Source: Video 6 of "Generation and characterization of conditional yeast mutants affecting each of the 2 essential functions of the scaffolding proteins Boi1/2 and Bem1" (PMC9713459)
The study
The authors tag Boi1, Boi2 and Bem1 with fluorescent proteins in living budding yeast (Saccharomyces cerevisiae), film where they are and how they behave, and make truncated and conditional mutant versions to test what their parts do.

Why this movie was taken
It belongs to the part on the separate domains of Boi1. The cells lack Boi2 (boi2Δ), and in place of full-length Boi1 they make only its C-terminal Pleckstrin-Homology (PH) fragment, residues 730-980, tagged with mNeonGreen (Boi1PH-mNG). There is one panel and one fluorescence channel, apparently shown in inverted grey, so darker should mean more tagged protein. Stills from this movie are described as spinning-disk confocal maximum projections of 6 planes at the bottom of the cell, 50 ms exposure. There are 100 frames; the printed clock runs from 0 to 49.5 s, so about 0.5 s per frame. Scale bar 2 µm. No drug or temperature shift is mentioned.

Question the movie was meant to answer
Where in the cell is the Boi1 PH fragment, and how is its signal distributed over time?

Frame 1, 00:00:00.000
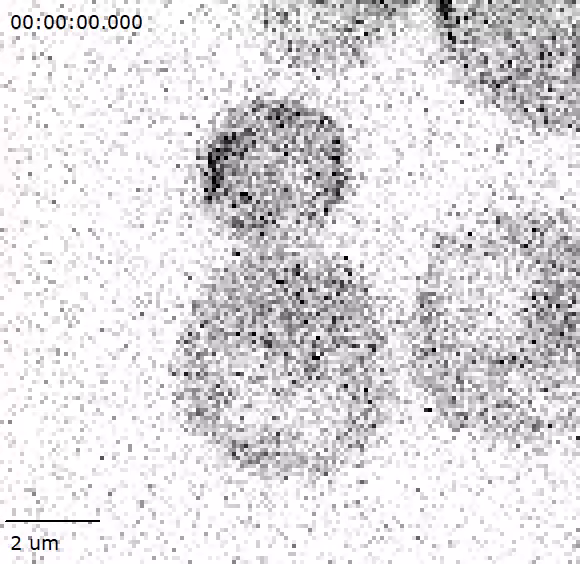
A budding yeast cell is growing a large bud, roughly 3 µm across, still joined to its mother at a narrow neck. Growth of this kind depends on polarity: active Cdc42 marks the bud cortex, actin cables deliver secretory vesicles there, and exocyst complexes tether them for fusion. From other work, Boi1 and Boi2 are cortical scaffolds that help this exocytosis. Their SH3 and proline-rich regions connect to partners such as Bem1, while the PH domain binds acidic membrane phospholipids and Cdc42-GTP. Here Boi2 is absent and only the Boi1 PH fragment remains, so the movie tests how far that domain can find the growing membrane by itself.

At this moment the fragment is enriched in the bud. Boi1PH-mNG lines the bud cortex unevenly, with its strongest patch along one flank and a weaker one on the opposite side, so the PH region evidently keeps some preference for bud membrane. The mother holds mostly diffuse protein with little cortical enrichment, suggesting a sizeable unbound cytosolic pool; its paler area is probably the vacuole, which excludes the fragment. The signal is close to the noise, so single dark pixels cannot be read as clusters. Whether the cortical patches persist or move needs later frames.

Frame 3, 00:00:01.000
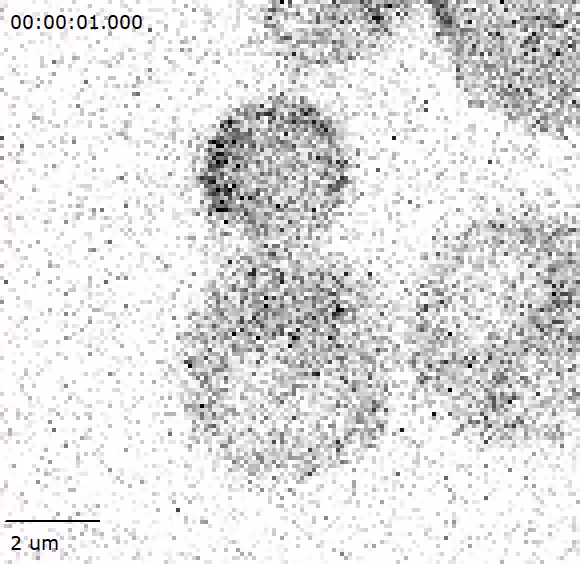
The PH fragment holds its place on the bud cortex over this second. The strong patch along one flank and the weaker enrichment on the opposite side both persist, so the unevenness is a real feature of the bud, while the individual dark pixels within them change and remain noise. A freely diffusing protein of this size would probably even out across a 3 µm bud in well under a second, so the lasting patch points to retention at the membrane. The likely holds are acidic lipids and Cdc42-GTP, though the movie cannot separate them. Individual molecules may still be swapping with the cytosol, because a steady patch is compatible with fast, balanced binding and release.

The mother remains mostly diffuse, with its probable vacuole still pale, and no comparable patch forms there. The flank patch seems to reach slightly nearer the neck now, but that shift is within the noise and does not show movement.

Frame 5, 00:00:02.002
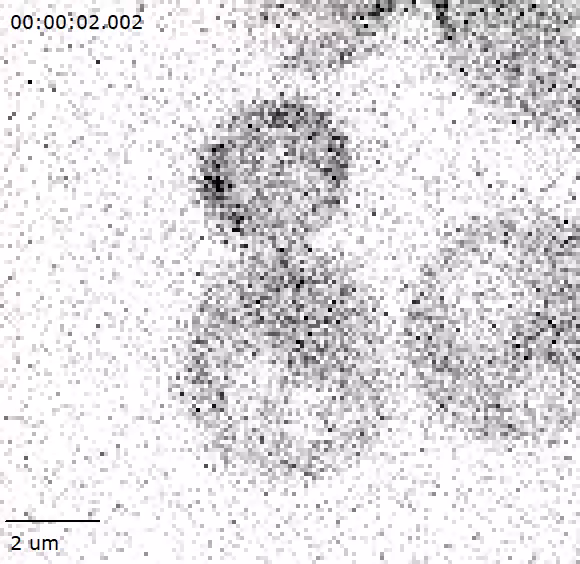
The PH fragment stays bound along the bud cortex, and its distribution has not clearly changed in this second. The strong flank is still the richest site, but Boi1PH-mNG now also shows at the bud tip and opposite flank, so the rim looks more continuous. That evening-out appears only in the latest frame and is close to the flicker, so it is not yet evidence of redistribution. A broad cortical hold with one favoured region would fit binding to lipids spread over the bud membrane plus a local attraction, perhaps Cdc42-GTP, though that is a guess.

In the mother, the fragment stays denser in the neck-side half and sparse where the vacuole probably sits. This may simply be cytosol displaced by the vacuole. A nuclear share is also possible, since Boi proteins have been reported in the nucleus, but without a nuclear marker the two cannot be told apart. No distinct band of fragment marks the neck.

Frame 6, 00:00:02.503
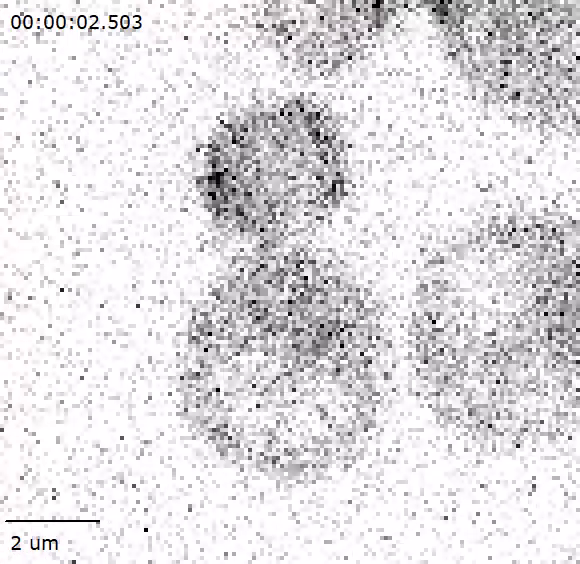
The PH fragment keeps the same bud-biased distribution, with no clear redistribution in this half second. Boi1PH-mNG remains strongest on the same flank, and the opposite flank and its shoulder toward the tip are again enriched. That repeat makes it more likely that the fragment is held on two sides of the bud rather than at a single polar spot. Between the rich flank and the tip the rim is hardly denser than the bud's interior, so the membrane is not coated evenly. Smaller gaps within the rim change between frames and remain within the noise.

In the mother, the fragment still fills the neck-side half, while a faint border surrounds the pale, probable vacuole. This border could be weak binding to the mother's plasma membrane, but a thin layer of cytosol squeezed between vacuole and cell surface would look the same. The neck-side half is also slightly denser on one side of the cell axis, beside the vacuole, as it has been since the start. That could be the nucleus or simply a thicker body of vacuole-free cytosol, and without a nuclear marker the two cannot be told apart. The neck still shows no separate accumulation.

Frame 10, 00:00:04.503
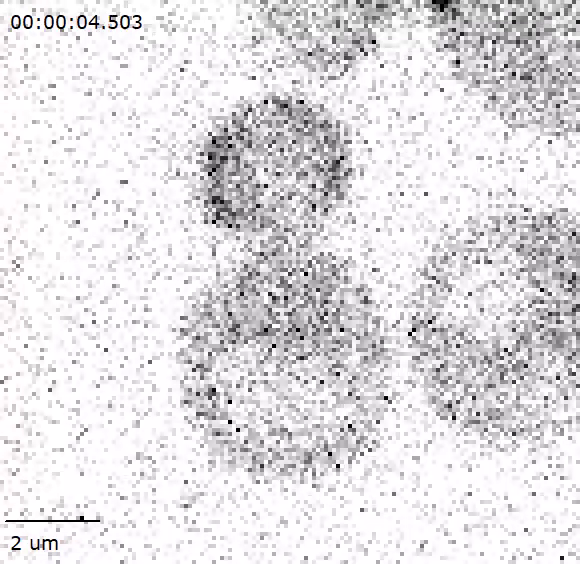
The bud cortex keeps its hold on the PH fragment for two more seconds, with the same flank richest and the opposite flank enriched throughout. The two-sided pattern is therefore stable over more than four seconds, as expected if binding and release are balanced at membrane sites that themselves change slowly. The rich flank now extends to the neck-side shoulder of the bud, and it does so repeatedly over the last second or so. Bound fragment may be spreading or re-forming there, but the change is small and the noise high. The neck itself still gains no band.

In the mother, single dense specks beside the vacuole come and go as noise, but the broader area there stays roughly a tenth denser than the matching area across the cell axis. A nucleus or deeper cytosol could each explain it. The fragment remains diffuse on the neck side, and a thin border around the pale, probable vacuole recurs, still compatible with either squeezed cytosol or weak membrane binding.

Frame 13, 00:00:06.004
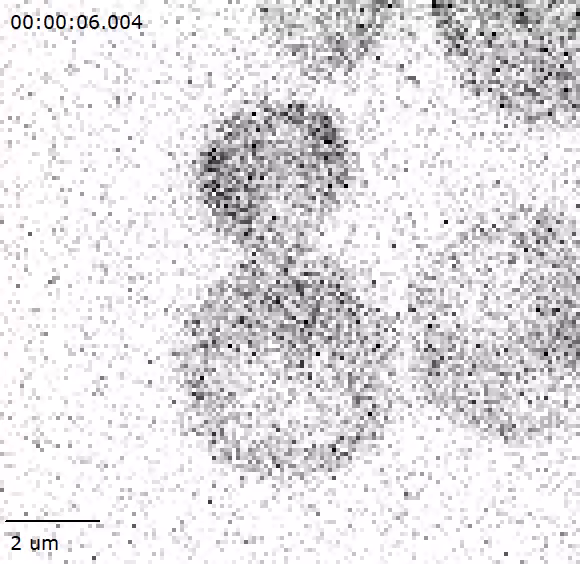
The bud keeps the PH fragment on its cortex, with no lasting redistribution over this second and a half. The rich flank and its extension toward the neck-side shoulder both persist, which strengthens the case that the extension is real. On the opposite side, Boi1PH-mNG is now densest at the shoulder near the tip rather than along the flank. That shoulder was enriched earlier too, so this fits patchy binding better than directed movement.

The fragment also appears across the bud's middle, in varying amounts. Some is probably cytosolic, but because the projection covers the cell's lower planes, some could be bound to the membrane beneath.

Diffuse fragment continues faintly through the neck, suggesting that mother and bud share a soluble pool. If so, binding sites in the bud, rather than a closed neck, probably maintain the bud's enrichment. A small dense spot at the mother's far pole appeared only briefly and cannot be called a cluster.

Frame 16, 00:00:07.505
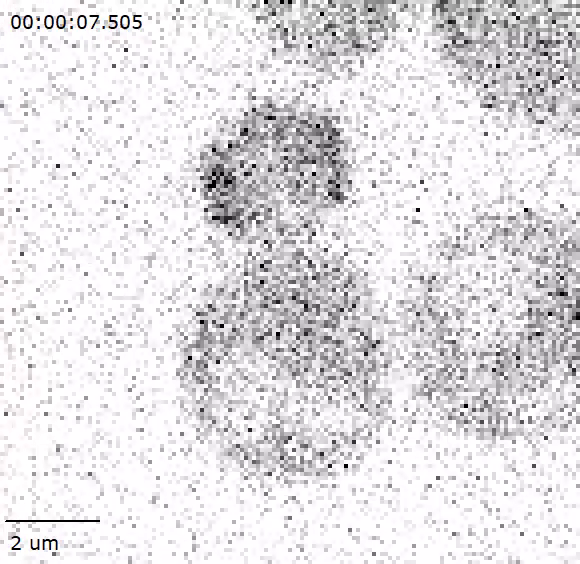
The bud still holds the PH fragment along its cortex, and the opposite side fills slightly. Boi1PH-mNG on its flank, thinner at 6 s, is denser for the last half second, while the tip-side shoulder keeps its fragment, so the enriched stretch there has lengthened rather than moved. On the rich flank, the fragment looks divided into a mid-flank patch and a neck-side patch, but only at this moment, so noise could have made the gap. Local binding and release over a receptive membrane would explain such shifts. Clusters sliding along the cortex are possible, but no patch can be followed continuously. The tip and the tip-side end of the rich flank stay poor in fragment, no denser than the bud's interior.

In the mother, the fragment remains diffuse on the neck side, and the layer beyond the probable vacuole at the far pole varies only within the noise, so no new polarity site is forming there. The neck still shows only faint, diffuse fragment.

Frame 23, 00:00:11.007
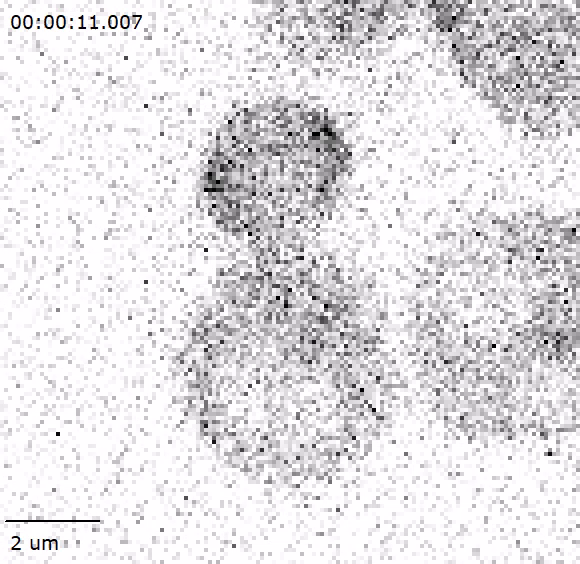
The bud builds a second strong patch of PH fragment on its opposite side. Boi1PH-mNG accumulates at the shoulder toward the tip, already somewhat enriched by 7.5 s, and by 11 s this patch matches or exceeds the rich flank. On the rich flank the fragment draws into a compact mid-flank patch around 9 to 10 s and then weakens a little. The gap noted earlier does not persist, so two separate clusters there are unlikely. The tip between the two sides stays poor in fragment, no denser than the bud's interior, so nothing is seen passing from one patch to the other around the tip. Recruitment from the cytosol, perhaps following small changes in lipids or Cdc42-GTP, explains the gain better than clusters sliding between the flanks.

In the mother, the thin border around the pale region persists, still either squeezed cytosol or weak membrane binding, and its thickness does not change beyond the noise. The neck carries only diffuse fragment, without a distinct band.

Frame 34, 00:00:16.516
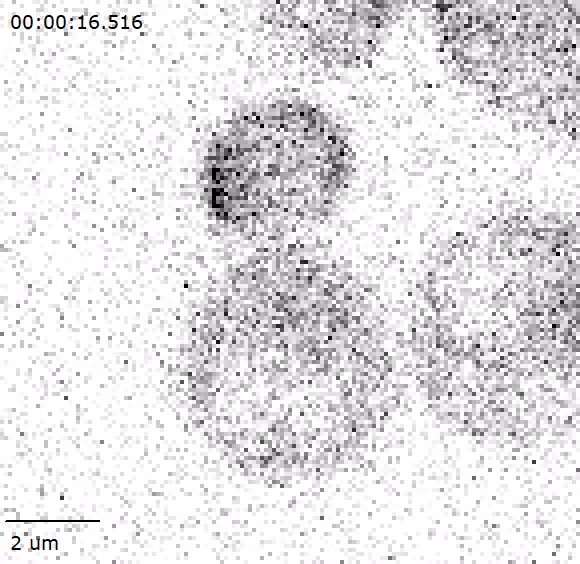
The bud holds two strong, compact patches of PH fragment on opposite sides, and the one on the opposite shoulder proves to be a site lasting seconds. Boi1PH-mNG is dense there from 11 s, peaks between about 12 and 15.5 s at roughly one and a half times its level in the first seconds, and is clearly weaker by 16.5 s. The rich flank's mid-part gains over the same time and is densest around 14 to 15.5 s. Bleaching therefore cannot explain the shoulder's loss. The fragment probably exchanges with the cytosol while local binding capacity, set by lipids or Cdc42-GTP, rises and falls over seconds; lateral spreading along the membrane could also thin a patch. The tip between the two patches stays poor in fragment throughout, no denser than the bud's interior, so they remain separate regions.

The neck carries only diffuse fragment. In the mother, the fragment stays diffuse around the pale, probable vacuole and forms no lasting cortical patch.

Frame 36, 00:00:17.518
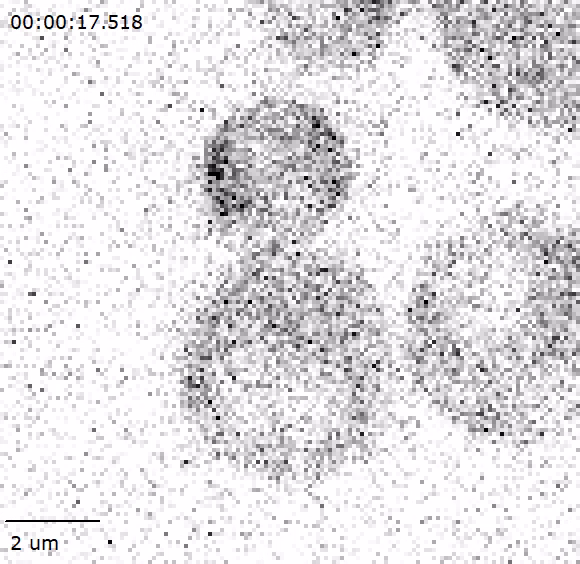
The opposite side of the bud has lost its compact shoulder patch, while the rich flank keeps its fragment. Boi1PH-mNG at the shoulder stays well below its earlier peak in all three frames from 16.5 to 17.5 s, so the loss seen at 16.5 s was not a one-frame flicker. The flank on that side, nearer the neck, is somewhat denser at 17.0 and 17.5 s. Some fragment may have spread along the membrane from the shoulder, or unbound there while other molecules bound on the flank; the movie cannot separate these. Either way, a patch that formed and thinned over several seconds fits changing local binding rather than a fixed landmark.

The rich flank looks weaker at 17.0 s and recovers half a second later, a dip within the flicker that does not show it disassembling. The mother's fragment stays diffuse on the neck side, and the border around the probable vacuole does not change beyond the noise. The neck gains no distinct band.

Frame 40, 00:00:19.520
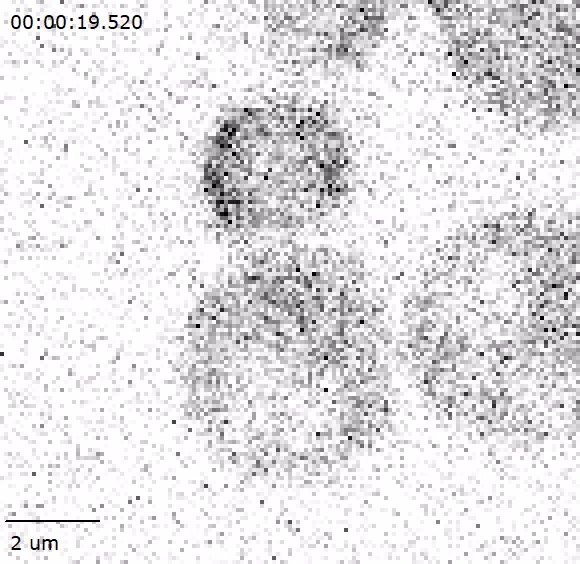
The bud keeps the PH fragment bound on both flanks, and over these two seconds the bound zone on the rich flank lengthens toward the tip. Boi1PH-mNG there was confined to mid-flank and the neck-side shoulder, and the stretch toward the tip was no denser than the bud's interior. That stretch is filling at 17.5 s and is nearly as dense as mid-flank by 19 to 19.5 s, so the enriched zone now covers almost the whole flank. The rest of the flank does not empty, though mid-flank is thinner than at its peak around 15 s. The fragment is therefore occupying more of a receptive membrane rather than moving as one cluster. Spreading over about a micrometre in two or three seconds could be lateral diffusion of bound protein, or new binding from the cytosol where lipids or Cdc42-GTP have changed. On the opposite side, the fragment is spread over shoulder and flank without a compact patch.

The neck shows no consistent change, so this gives no evidence of closure. In the mother, the border beside the probable vacuole varies only within the noise, so its fading does not tell squeezed cytosol from weak membrane binding.

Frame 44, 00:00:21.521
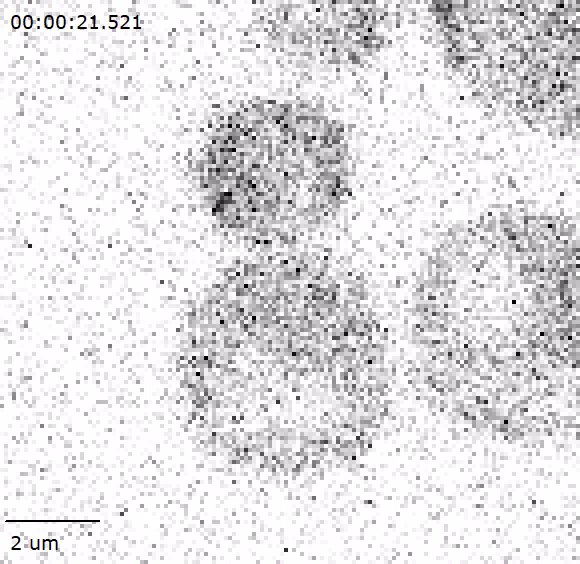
The bud keeps the lengthened zone of PH fragment on its rich flank. Boi1PH-mNG stays dense on the stretch toward the tip from 19.5 to 21.0 s and looks weaker there only in the last frame, which is too little to show a loss. Mid-flank has thinned to about the level of the two shoulders, so the single compact patch of the first 17 s has become a broad band. This fits bound fragment spreading, or binding sites redistributing, along the flank. The opposite shoulder loses more of its fragment, while the opposite flank nearer the neck stays moderately enriched.

The contrast between rim and interior is lower at 21 to 21.5 s than at 20 s. The interior hardly changes and the drop lies within the ordinary frame-to-frame scatter, so it does not show release into the cytosol.

Diffuse fragment spans the neck, compatible with a shared soluble pool and an open neck. In the mother, the border around the probable vacuole remains and cannot yet be assigned to cytosol or weakly bound fragment.

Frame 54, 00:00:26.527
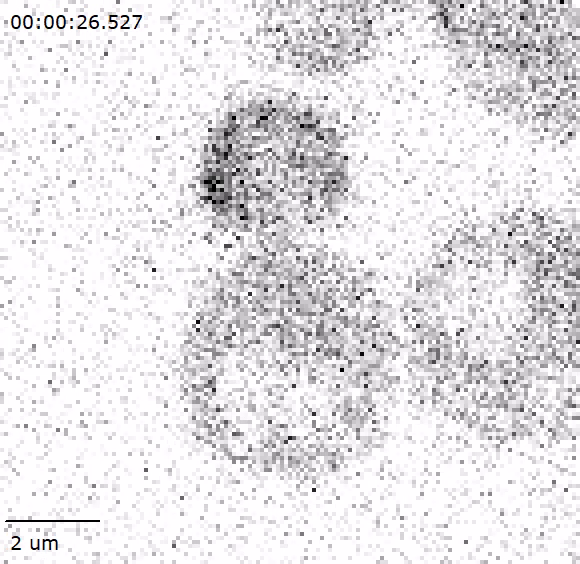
The bud gathers the PH fragment at two cortical sites during these five seconds while keeping the broad band on its rich flank. On the opposite flank, Boi1PH-mNG builds a patch that is clear from about 22.5 to 26 s and densest at 24 to 25.5 s, then weaker at 26.5 s. This patch lies nearer the neck than the shoulder patch of 12 to 15.5 s. The densest place on that side has moved gradually neckward since then, so slow drift along the membrane is possible, although the signal between the two peaks is too weak to follow as one patch. Local changes in binding would look the same.

On the rich flank, the stretch toward the tip is densest at 22 to 23 s; then a compact mid-flank patch re-forms and is strong by 26 s, while the tip-side stretch keeps its fragment. Such re-concentration at an earlier site suggests a lasting local bias in the membrane there. The tip itself is slowly becoming denser.

Diffuse fragment again spans the neck without a band. The mother stays mostly diffuse, and its border around the probable vacuole does not change beyond the noise.

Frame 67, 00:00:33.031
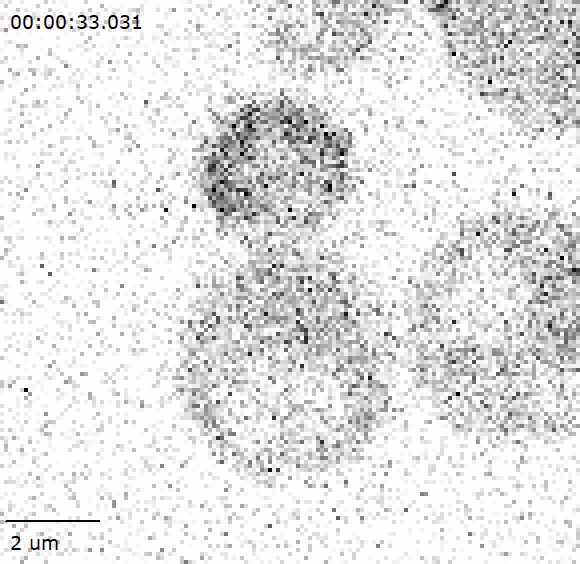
The bud keeps the PH fragment on its cortex, and the tip has now become a binding region too. Boi1PH-mNG fills the tip-side shoulder of the rich flank and the tip by 28 to 28.5 s, is less concentrated there around 30 to 31 s, and remains denser than the interior at 32 and 33 s. In the first 17 s the tip was no denser than the interior, so this gain, which began around 18 s on the neighbouring flank, is a real spread of the enriched zone.

The compact mid-flank patch on the rich side is strongest around 27 to 30 s, then weakens but does not disappear. The opposite side stays moderately enriched, with its shoulder slightly denser around 30 to 33 s. Once the bleaching common to all cells is allowed for, the bud holds roughly a tenth more fragment than in the first seconds, while the mother's amount is unchanged. More recruitment to the bud membrane would do this, but so would a slight tilt that brings more of the bud into the imaged planes. The shifts within the rim probably reflect exchange with the cytosol together with lateral diffusion.

The neck carries only diffuse fragment. The mother keeps its thin border around the probable vacuole, without a lasting cortical patch.

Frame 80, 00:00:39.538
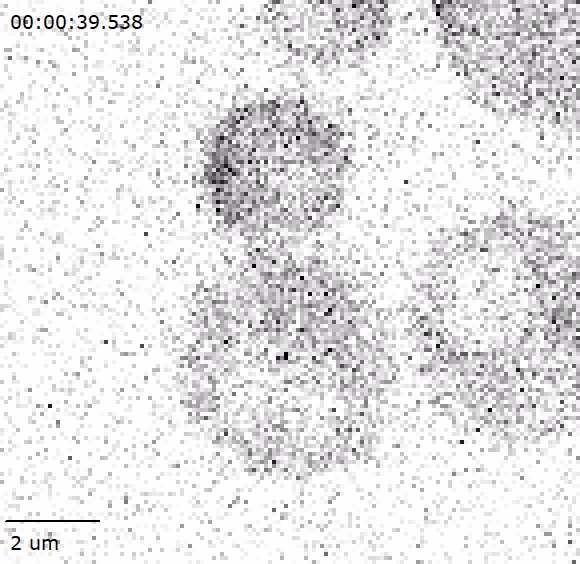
The bud keeps the PH fragment on its cortex, and for about two seconds the tip and its shoulder, not the usual mid-flank, become the richest site. Boi1PH-mNG lines the whole rich flank and tip-side shoulder at 34 to 35 s. From 36.5 to 37.5 s the densest band lies across the tip and its shoulder on the rich side, while mid-flank stays enriched. At 38 to 39 s the tip is less dense but still well above the bud's interior. The tip has therefore become part of the enriched zone, which now runs from the rich flank around the tip. Over the same time the opposite flank nearer the neck thins, so binding has become biased toward the rich flank and tip. Exchange with the cytosol and lateral diffusion could each contribute.

At 39.5 s the rim stands out a little less from the interior, but a dip of this size is common between frames and does not show release.

The neck and mother keep mostly diffuse fragment, without a lasting cortical patch.

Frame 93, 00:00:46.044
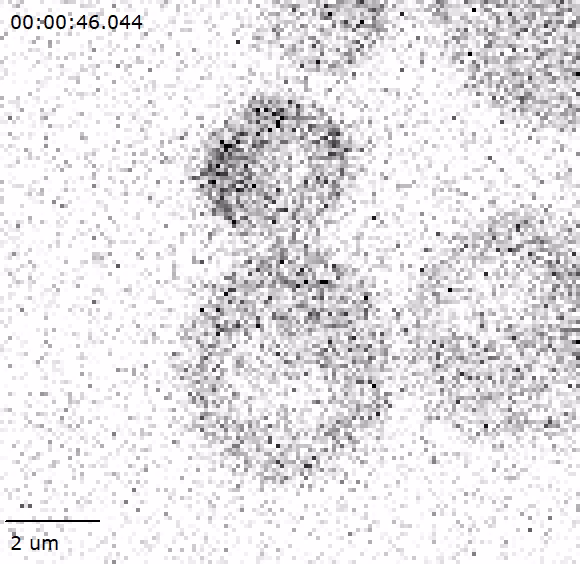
The bud's centre becomes poor in PH fragment while its rim stays enriched. Between about 39.5 and 42 s a round, pale region roughly a micrometre across appears off-centre in the bud, where Boi1PH-mNG falls to about half its earlier level, and it persists to 46 s. It excludes the fragment much as the mother's probable vacuole does, so a bud vacuole moving into the imaged planes is the likeliest explanation. From other work, vacuoles enter buds while these are still small (PMC8627559), so a bud this size would be expected to contain one, but no vacuole marker confirms it.

The opposite side fills again at the same time. Fragment is dense at its shoulder from about 40 to 43.5 s and matches or exceeds the rich flank, so that around 41.5 s a nearly continuous arc runs from the rich flank across the tip to the opposite flank. The shoulder then weakens at 44 s and partly recovers. A broadly receptive membrane occupied by exchanging molecules would behave this way. The neck-side rim of the bud stays poor in fragment.

The mother's thin border around the probable vacuole remains and is never enriched like the bud cortex. The neck carries only diffuse fragment.

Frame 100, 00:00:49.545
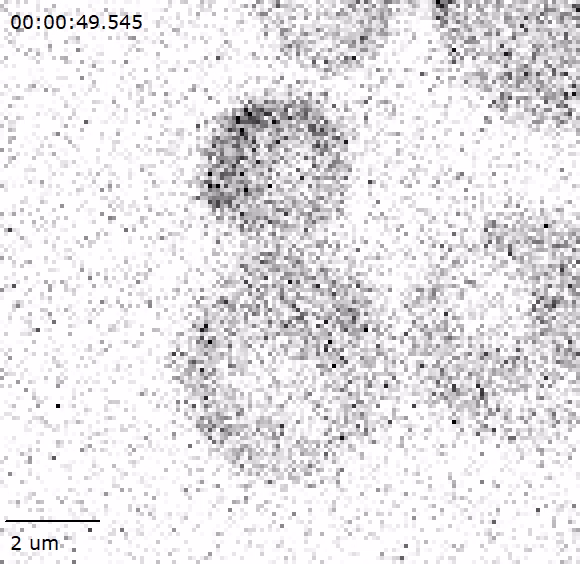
The bud ends the movie with the PH fragment still concentrated on its cortex, but over a wider arc than at the start. Boi1PH-mNG now lies from the originally favoured flank through its tip-side shoulder to the tip, with these parts almost equally dense. At the start only mid-flank was so rich, and the tip was no denser than the interior. The flank's preference therefore lasts nearly 50 s but loses much of its lead. The opposite flank is denser at 47 s and thin at the end, and the neck-side rim stays poor in fragment. The favoured flank is broad and reaches inward, so a tilted bud showing more membrane could contribute, alongside local lipids or Cdc42-GTP.

The pale region in the bud's centre, probably its vacuole, is still present. In the mother, the thin strand of cytosol that separated two lobes of the probable vacuole early on is no longer resolved, so the lobes have probably shifted together or fused. The mother keeps mostly diffuse fragment, and the neck gains no lasting band.

The PH region therefore suffices for bud-cortex preference without full-length Boi1 or Boi2, but the movie does not show whether it supports exocytosis.

